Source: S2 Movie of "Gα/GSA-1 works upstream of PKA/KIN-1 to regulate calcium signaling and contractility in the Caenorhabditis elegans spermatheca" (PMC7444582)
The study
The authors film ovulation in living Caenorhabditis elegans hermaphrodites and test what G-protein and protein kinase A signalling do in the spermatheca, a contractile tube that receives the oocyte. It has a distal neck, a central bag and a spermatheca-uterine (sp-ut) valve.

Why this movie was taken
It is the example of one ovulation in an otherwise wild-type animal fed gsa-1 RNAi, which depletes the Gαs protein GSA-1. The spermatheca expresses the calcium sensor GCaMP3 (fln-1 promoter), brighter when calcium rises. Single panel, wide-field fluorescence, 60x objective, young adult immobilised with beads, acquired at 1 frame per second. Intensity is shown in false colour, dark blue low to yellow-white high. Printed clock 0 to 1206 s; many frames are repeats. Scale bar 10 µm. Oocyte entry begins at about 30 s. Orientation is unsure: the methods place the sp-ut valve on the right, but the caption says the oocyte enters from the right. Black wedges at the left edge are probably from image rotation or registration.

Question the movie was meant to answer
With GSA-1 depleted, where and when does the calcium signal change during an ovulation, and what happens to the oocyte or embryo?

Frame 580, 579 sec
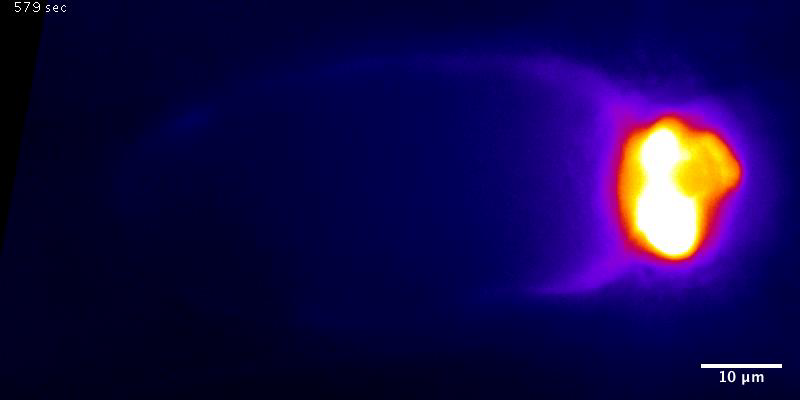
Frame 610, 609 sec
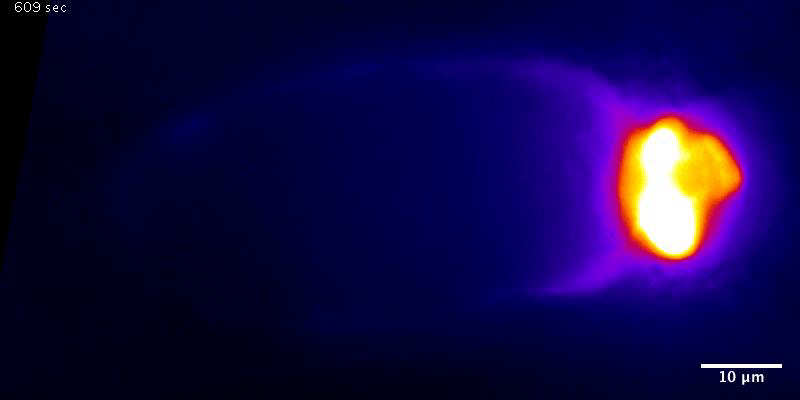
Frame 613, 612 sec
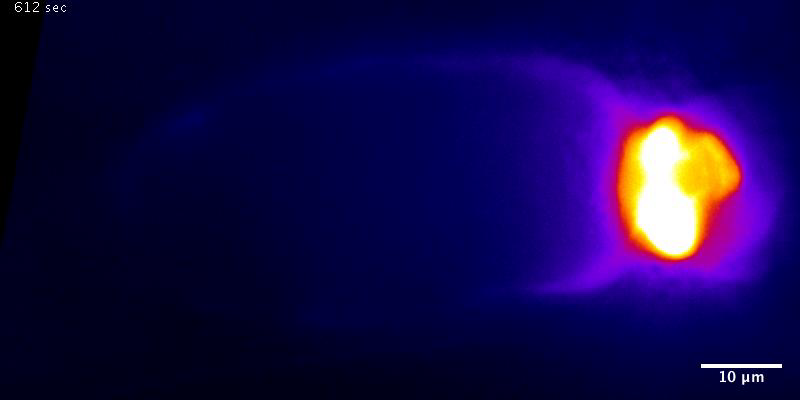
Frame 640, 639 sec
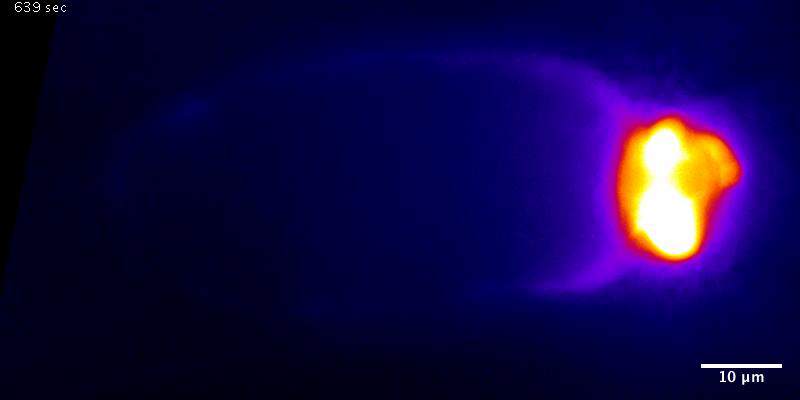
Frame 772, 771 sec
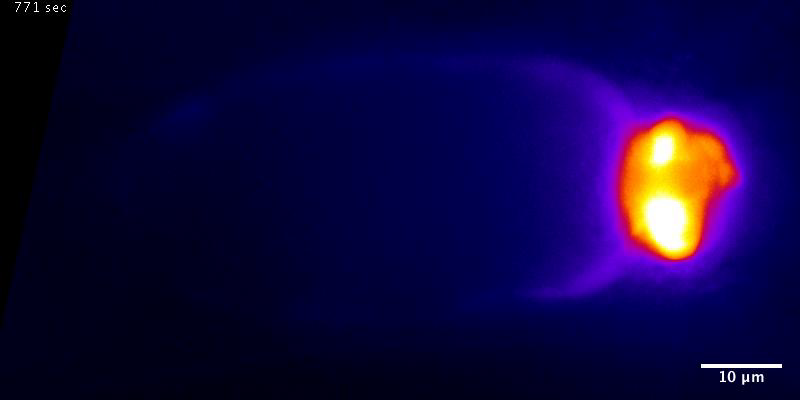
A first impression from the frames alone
A one-off fan of GCaMP3 signal outside the proximal mass, lasting about 3 s and following a small tissue jolt. Seen: at 612 s a faint signal with a recognisable outer edge reaches about 8 µm outward from the mass. It is absent at 609 s and 621 s, and the notes place its loss at 615 to 618 s. The corner body tip and distal patch shift at 606 to 609 s, just before it. The notes record smaller, brief patches near this place at 6 and 33 s. Established: the valve joins the uterus here. Inference: this may be a calcium spike in valve or uterine cells, possibly triggered by movement, or a failed valve opening that briefly pushes sensor-expressing tissue into view. It is larger than the regular rim pulses and comes only 12 s after the last one, so it looks like a different event. If it is a failed opening, the bag showed no push at that moment.

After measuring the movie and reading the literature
Brief calcium-sensor flash outside the trapped spermatheca
In one worm whose fertilized egg is trapped in the spermatheca, a cell-sized patch just outside the closed exit lit up with calcium sensor once, for a few seconds, and similar but fainter flashes recurred in one other worm lacking the related enzyme KIN-1/PKA.

What could not be tested comes first: there is no calcium-insensitive reference, cell marker or DIC, and only one animal per condition. Cell identity, trigger and any effect of GSA-1 are therefore untested.

When GSA-1 is depleted the embryo stays in the spermatheca and the proximal end glows for the whole film. At 612 s, once in 403 unique images, a cell-sized area just outside this mass brightens and is almost gone three seconds later.

The observation holds. The area reads 40, 64, 45, 41 over four images, about 53 robust SD; nothing after entry comes close. Bag and far background change by less than one level. The patch has a plateau and a sharp lower edge. The mass does not shift as a whole. A displaced copy of it lowers the residual in the patch from 23 to 16 but badly misfits the mass. The rim pulses, about every 24 s, light the whole rim and are a different event.

The jolt before it is real, about 0.35 µm at 606 s and in the top 1% of steps, but only 1 of 16 steps of at least 2 px is followed by a flash. A failed valve opening is unlikely because mass and bag were still.

One of four other films shows similar flashes. In one kin-1(RNAi) animal I judged 8 of 26 detections clean; in 4 of these the mass was unchanged, in 4 it dimmed, so movement may add to those. One precedes oocyte entry. They are weaker and softer than the fan. At the kin-1 rate about six would be expected here and one large one was seen, so they may not be the same phenomenon. Control, kin-2(RNAi) and GSA-1(GF) films gave none, but the control is short: about 1.4 would be expected before exit, so none is unsurprising.

The best reading is a calcium transient in a cell at or beyond the valve. The fln-1a reporter is expressed in uterus and spermatheca, which makes a uterine cell plausible, not shown. Movement into focus remains at about 12%.

The source paper does not report it in the text read or in Fig 1, S3 or S4. Its whole-frame trace would carry about 0.05 F/F0, below the 0.1 peak threshold. The nearest opened paper, PMC3650001, describes valve pulses at entry and after exit; the isolated outside flash is what is left as new. A red reference with a uterine marker, counted over equal times in control, gsa-1 and kin-1 animals, would decide.

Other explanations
1. Movement or focus change bringing a bright fold into view: about 12%. For: 0.35 µm tip step at 606 s, 99.4th percentile; shifted copy reduces fan residual 23 to 16; 4 of 8 kin-1 flashes come with a changing mass. Against: 0.05 px or less whole-mass shift, 15 of 16 larger steps have no fan, 4 of 8 kin-1 flashes have an unchanged mass. Decisive test (red reference) cannot be run.
2. Failed valve opening: about 4%. Against: mass and bag do not move at 612 s and the embryo stays. DIC not available.
3. Bloom of the saturated core: about 2%. Against: one-sided, sharp edge; other halo regions rise about 2 levels.
4. Frame, lamp or compression artefact: about 2%. Against: local, still +5.3 levels in the next unique image.
5. Valve or outermost spermathecal cell rather than uterine: about 35%, a variant of the main reading.
6. Triggered by the jolt: untested, n=1. Against a required jolt: 847 and 1138 in kin-1 follow quiet images (change percentiles 38 and 0; 2 and 5). For: 1345 and 1387 follow active ones (84-87).

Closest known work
Nearest: PMC3650001 (opened, passages). Same fln-1p::GCaMP sensor; valve pulse at oocyte entry, bag waves, valve pulse after exit, and no change in fln-1p::GFP with shape change. New here: one isolated flash outside the bright mass, about 580 s after entry, without entry or exit.
PMC7444582 (opened): the source; sustained valve calcium, no such flash in what I read.
PMC3143143 (opened, passages): fln-1a reporter in spermatheca, sheath, uterus; no calcium.
PMC7340503 (opened, passages): GCaMP at valve and bag in wild type and pezo-1; no outside flash in passages returned.
PMC12645292 (opened, passages): goa-1 follow-up with kymograms; none in passages returned.
PMC6473838 (listed, not opened): review of gonad actin.

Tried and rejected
Displaced-copy model of the mass: poor fit, though it lowers the fan residual from 23 to 16. Global flash: rejected. Reset of the rim rhythm by the fan: next interval 33 s, but equal or longer ones occur elsewhere. Jolt as a general trigger: mixed in kin-1. Apparent flashes displayed from S1, S4 and S5 (8 frames): movement or pulses. Of 26 S3 detections, 18 were not counted as clean: several mix with mass brightening or movement and the others were not all inspected singly. Slow fall of corner signal from about 634 s: coincidence of n=1, not pursued.

